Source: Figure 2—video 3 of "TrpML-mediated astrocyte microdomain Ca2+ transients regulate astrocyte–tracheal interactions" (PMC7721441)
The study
The authors image calcium in astrocytes of the larval Drosophila central nervous system and ask what generates and modulates the brief, local, near-membrane calcium signals (microdomain transients) in their fine processes, and what these signals do.

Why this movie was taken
It tests the response to hydrogen peroxide, a source of reactive oxygen species, in a trpml1 loss-of-function mutant (TrpML is a TRP channel); a companion movie shows wild type. The preparation is an acutely dissected third-instar larval CNS, imaged in the ventral nerve cord. Astrocytes express membrane-tethered myr-GCaMP5a (shown in grey; brighter when calcium rises). Single panel, one focal plane, spinning disk confocal, 40X water objective. The printed clock runs from 0 to 361 s over 171 frames, about 2.1 s apart. By the methods, drug in buffer (final hydrogen peroxide 0.1 mM) is added to the bath about halfway, near 3 min; the last frame carries the label "hydrogen peroxide". No scale bar is visible in the two frames seen.

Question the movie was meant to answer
How does astrocyte calcium activity in the trpml mutant compare before and after hydrogen peroxide is added?

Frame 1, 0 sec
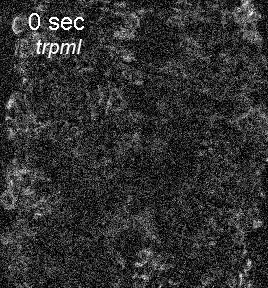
Astrocytes of the larval ventral nerve cord have cell bodies around the edge of the synaptic neuropil, and from there they send finely branched processes in among the synapses and air-carrying tracheal branches. Membrane-tethered myr-GCaMP5a reports calcium just beneath their plasma membrane, where brief, local microdomain transients normally flicker on and off over seconds. Such transients need calcium to enter the cytosol through channels, either from outside or from internal stores. TrpML is a candidate: in mammalian cells its relative TRPML1 is a lysosomal cation channel that oxidants can open. Here trpml is lost, so adding hydrogen peroxide asks whether astrocytes can still turn an oxidative signal into calcium activity without it.

Before the drug, near-membrane calcium appears low across most of the neuropil, where the reporter is dim and barely above noise. Brighter patches lie mainly along the lateral margins, with a few nearer the middle; a ring-like profile at one edge is probably the membrane of a cell body. These patches could be local calcium elevations, or simply places where more reporter-bearing membrane crosses the focal plane. One frame cannot separate the two, nor give a transient rate, so it serves as the baseline for comparison.

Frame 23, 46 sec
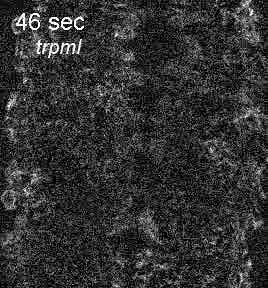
Before peroxide, the trpml astrocytes stay mostly quiet, with a few small, local changes in near-membrane calcium and no wave spreading between cells. Most of the bright patches along the lateral margins, and the probable cell-body ring, keep their places for 46 s. This favours reporter-rich membrane over brief transients as their main source, which the first frame could not settle.

A few spots do vary. Two small sites, one inward of the ring and one toward the rear of the opposite half, brighten and fade between about 23 and 32 s; they are the only changes here as short as a microdomain transient. Other changes last longer: a patch of processes near the midline becomes clearer in a step near 20 s and is still visible at 46 s, a neighbouring cluster dims over the first 20 s, a patch beside the ring brightens near 20 s and is partly faded by 46 s, and a small patch in the opposite half brightens gradually. If these are calcium, some can still enter the cytosol without TrpML, perhaps through other channels. Their contrast is close to noise, so slight focus shifts could contribute.

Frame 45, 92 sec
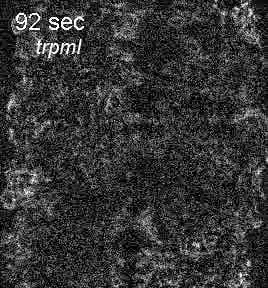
Without TrpML, the astrocytes still raise near-membrane calcium in at least one stretch of process before peroxide, but slowly. Near one lateral margin, a short curved strand that is barely above noise at 54 s brightens from about 57 s, peaks near 80 s at roughly twice its starting signal, and is weaker but still visible at 92 s. Astrocyte microdomain transients in intact second-instar larvae average 3.7 s (PMC5348542), so this rise, already longer than 30 s, is not a typical one. It probably reflects sustained entry through another channel, or slow clearance, in that process. Neighbouring patches keep their places; the tissue creeps very slightly sideways from about 70 s, after the strand has begun to brighten, so refocusing may add to the change but does not readily explain its start.

In the opposite half, the small patch seen at 46 s fades gradually from about 65 s, and another site toward the rear of the field brightens by 92 s. These sites change at different times and no wave links them, which fits separate local calcium handling in each process. The midline patch has now persisted for about 70 s, so it looks more like reporter-rich membrane than the microdomain signal I suggested earlier.

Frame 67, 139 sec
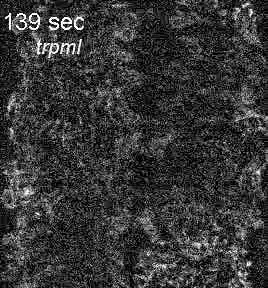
Still before peroxide, the trpml astrocytes hold a low, patchy level of near-membrane calcium, and the largest gain is confined to one territory toward the rear of the field. The site there that had brightened by 92 s dims near 120 s and then returns brighter. From about 116 s nearby fine processes also become clearer, and by 131-139 s a broader group is modestly brighter. The lateral patches and probable cell-body ring keep their places, so the change looks local, but a slight tilt or focus drift in that corner could also produce it.

If it is calcium, this slow, fluctuating rise is unlike a brief microdomain transient and probably reflects sustained entry or slower clearance in those processes. Near the midline, another faint patch emerges by about 124 s and is clearer at 139 s. The lateral strand from the last interval fades gradually and is back to its starting level by about 137 s, so its whole rise and fall took roughly 80 s. No wave links these sites, so the mutant's baseline remains weak and local.

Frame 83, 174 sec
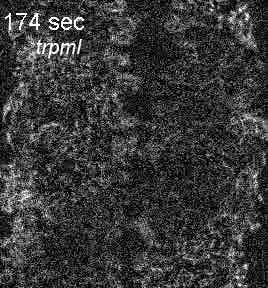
Still without the peroxide label, the trpml astrocytes show no burst of microdomain transients and no spreading wave. The main event is a movement of the tissue: between about 163 and 168 s the whole field jumps by a little over 1% of its width, sideways toward the margin that holds the probable cell-body ring and slightly rearward. The ring loses definition, so partly different membrane is imaged afterwards. Fine processes on that side become clearer after the jump, which refocusing can explain.

Two changes begin before it. The rear group of processes starts to fade soon after 139 s and is clearly dimmer by 174 s; the early part of that fade fits falling calcium, while the later part cannot be told from the shift. The thin, curved process that becomes visible around 156 s is the same lateral strand that brightened from 57 s and had faded by 139 s. It begins to recover before the jump, so it may be a second slow, local calcium rise in the same process, although its extra clarity after 167 s may be focus. The mutant's baseline therefore remains weak and local just before the expected drug addition.

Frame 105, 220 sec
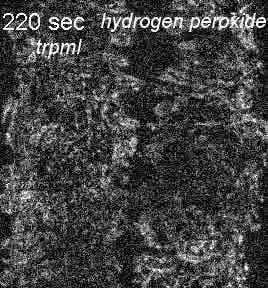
Hydrogen peroxide is labelled as present from 182 s, but the trpml astrocytes answer with neither a burst of brief microdomain transients nor a spreading wave. The most striking change comes just before the label: between 174 and 180 s, processes beside the midline, fine strands crossing the front of one half and the rear group all become clearer, while the opposite lateral margin dims, then recovers by about 195 s. Opposite changes on the two sides, just after a sideways jump, point to the tissue tilting through focus, perhaps as the drug was being added. A fast calcium rise in some processes is possible but would not readily explain the dimming. Most of these newly clear processes keep the same outlines to 220 s, so they are not switching on and off over seconds. The rear group's abrupt return suggests that focus also caused the later part of its fade.

From 182 to 220 s a slower change follows: fine processes brighten gradually, mainly in the half whose margin had dimmed, while the dark gap at the rear of the midline stays dark. Some of this is the tissue settling back, but a slow rise in resting near-membrane calcium after peroxide is possible. About 40 s into peroxide, the absence of rapid transients fits a need for TrpML.

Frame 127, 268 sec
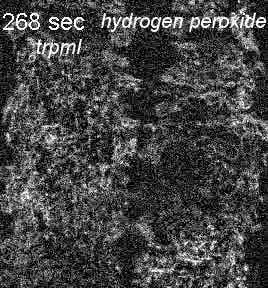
About 86 s into peroxide, the trpml astrocytes still show no burst of microdomain transients and no spreading wave, but their fine processes continue to brighten slowly. The gain is strongest in the half that had dimmed at the drug addition, where signal above background rises by about a fifth between 220 and 250 s and then levels off. The processes that became clear around 178 s keep nearly the same outlines. The tissue has almost stopped moving sideways by now, and the dark gap at the rear of the midline does not brighten, so a slow rise in resting near-membrane calcium is plausible, for example because oxidation slows calcium pumping; slow refocusing is not excluded. The companion wild-type movie also brightens over this period, so such a rise may not need TrpML.

One small patch in that half stands out: its signal more than doubles between about 225 and 265 s, when it begins to look like a tiny ring. Its shape suggests reporter-bearing membrane around a small profile, with either local calcium or focus adding brightness. Without TrpML, then, any response so far is slow and diffuse, which fits a need for TrpML in rapid oxidant-evoked signalling; comparison with more animals is needed to establish that.

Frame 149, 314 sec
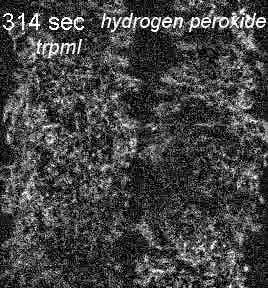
More than two minutes into peroxide, the trpml astrocytes still show no burst of microdomain transients and no spreading wave, and the slow brightening that followed the drug has stopped. Near-membrane signal holds its new, higher level from about 250 s through 314 s, so whatever raised it neither grows nor reverses in this interval. The tiny ring I flagged at 268 s persists, fluctuating slightly, and does not recruit its neighbours, so it is more likely reporter-bearing membrane around a small profile than a calcium response.

The midline patch and the strands across the front of one half keep their brightness within noise. A bright site in the rear group dips from about 275 s to 295 s and then largely recovers, and processes along the rear of one margin dim slightly; slow focus drift or a small local fall in calcium could explain either.

A delayed burst through other channels therefore looks less likely over this period. The mutant's lack of transients fits a need for TrpML in turning oxidant into rapid calcium signals, although loss of TrpML could also leave astrocytes less active generally.

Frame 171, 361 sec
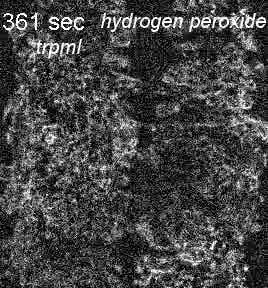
Almost three minutes into peroxide, the trpml astrocytes still show no burst of microdomain transients and no spreading wave. A few small, separate sites brighten for roughly 4-6 s each, including one at the front lateral margin at about 323-329 s and one near the opposite margin at about 344-348 s. They last about as long as ordinary microdomain transients, so astrocytes without TrpML can probably still make occasional ones, but such rises are no more frequent than before peroxide and remain close to noise.

The tiny ring and the short process beside it persist to 361 s, with only frame-to-frame variation in sharpness, and the midline patch keeps its brightness. A looped membrane outline at the front lateral margin is seen only when the caption over it disappears, so it shows neither a response nor a shift of focus. The rear processes are slightly brighter than at 314 s, too little to separate calcium from refocusing.

Overall, brief calcium signals stay rare before and after peroxide, while the slow gain that followed the drug persists. This fits TrpML being needed for rapid oxidant-evoked transients. Whether oxidant opens the channel directly is uncertain: in mammalian lysosome recordings, peroxide needed about 1-10 mM to do so noticeably (PMC4931332), well above the 0.1 mM used here. A stimulus that bypasses TrpML would test for generally poor excitability.

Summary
Astrocytes of the larval ventral nerve cord send fine processes into the synaptic neuropil, where local calcium entry normally produces brief microdomain transients. Membrane-tethered myr-GCaMP5a reports calcium beneath their membrane, here in animals lacking TrpML. At baseline the signal was low and patchy, with few brief rises. One lateral strand of processes brightened from about 57 s, peaked near 80 s and faded by about 137 s, then began to recover before the tissue moved. The whole field jumped sideways at 163-168 s, and at 174-180 s, just before peroxide was labelled (182 s), processes beside the midline, at the front of one half and in the rear group became clearer in one step while the opposite margin dimmed and later recovered. Their outlines then persisted. Fine processes brightened slowly, mainly in one half, until about 250 s and then held that level, with no burst of transients or spreading wave through 361 s.

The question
The trpml astrocytes show sparse local activity before peroxide and no increase in brief transients during the following three minutes. Counted in the same way and leaving out the movement, there were about 15 local rises in 142 s before and 8 in 149 s after; the companion wild-type movie gave 92 and 129 over the same spans. The mutant is thus much quieter even at baseline, and the wild-type increase is modest by this count. Signals as large as a typical wild-type rise would mostly have been found, but smaller ones could be missed. Overall brightness did rise: about 40% of the total gain came before 174 s, about a fifth with the step, and the rest between about 184 and 250 s. Wild type brightens after peroxide too, so this slow gain may not need TrpML. The movie therefore fits TrpML being needed for oxidant-evoked transients, but it cannot separate that from low activity in general, and it is one preparation of each genotype.

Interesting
1. The lateral strand rises and falls over about 80 s and then begins to recover, which suggests that another channel, or release from stores, can raise calcium without TrpML. It is far slower than the 3.7 s average transient in intact second-instar larvae (PMC5348542). Confidence is moderate to low, because it is one process near noise and slight tissue drift overlaps it. Removing external calcium, blocking stores or knocking down other TRP channels in trpml astrocytes would test it.

2. Fine processes brighten slowly, in part before peroxide and again after it until about 250 s, while the dark gap at the rear of the midline stays dark. Resting calcium could be creeping up, perhaps because oxidant slows calcium pumping, but refocusing after the tissue moved is a serious alternative. Confidence in a calcium cause is low to moderate. A calcium-insensitive membrane marker imaged alongside, volume imaging and a vehicle-only control would separate these.

3. One small patch more than doubles in brightness between about 225 and 265 s, looks like a tiny ring by then and persists to 361 s. Astrocyte membrane may wrap a neurite or tracheal branch, or a swollen compartment may carry the reporter. Confidence is moderate that it is membrane, low about its identity. Co-labelling neurons, trachea and lysosomes, or electron microscopy, would identify it.

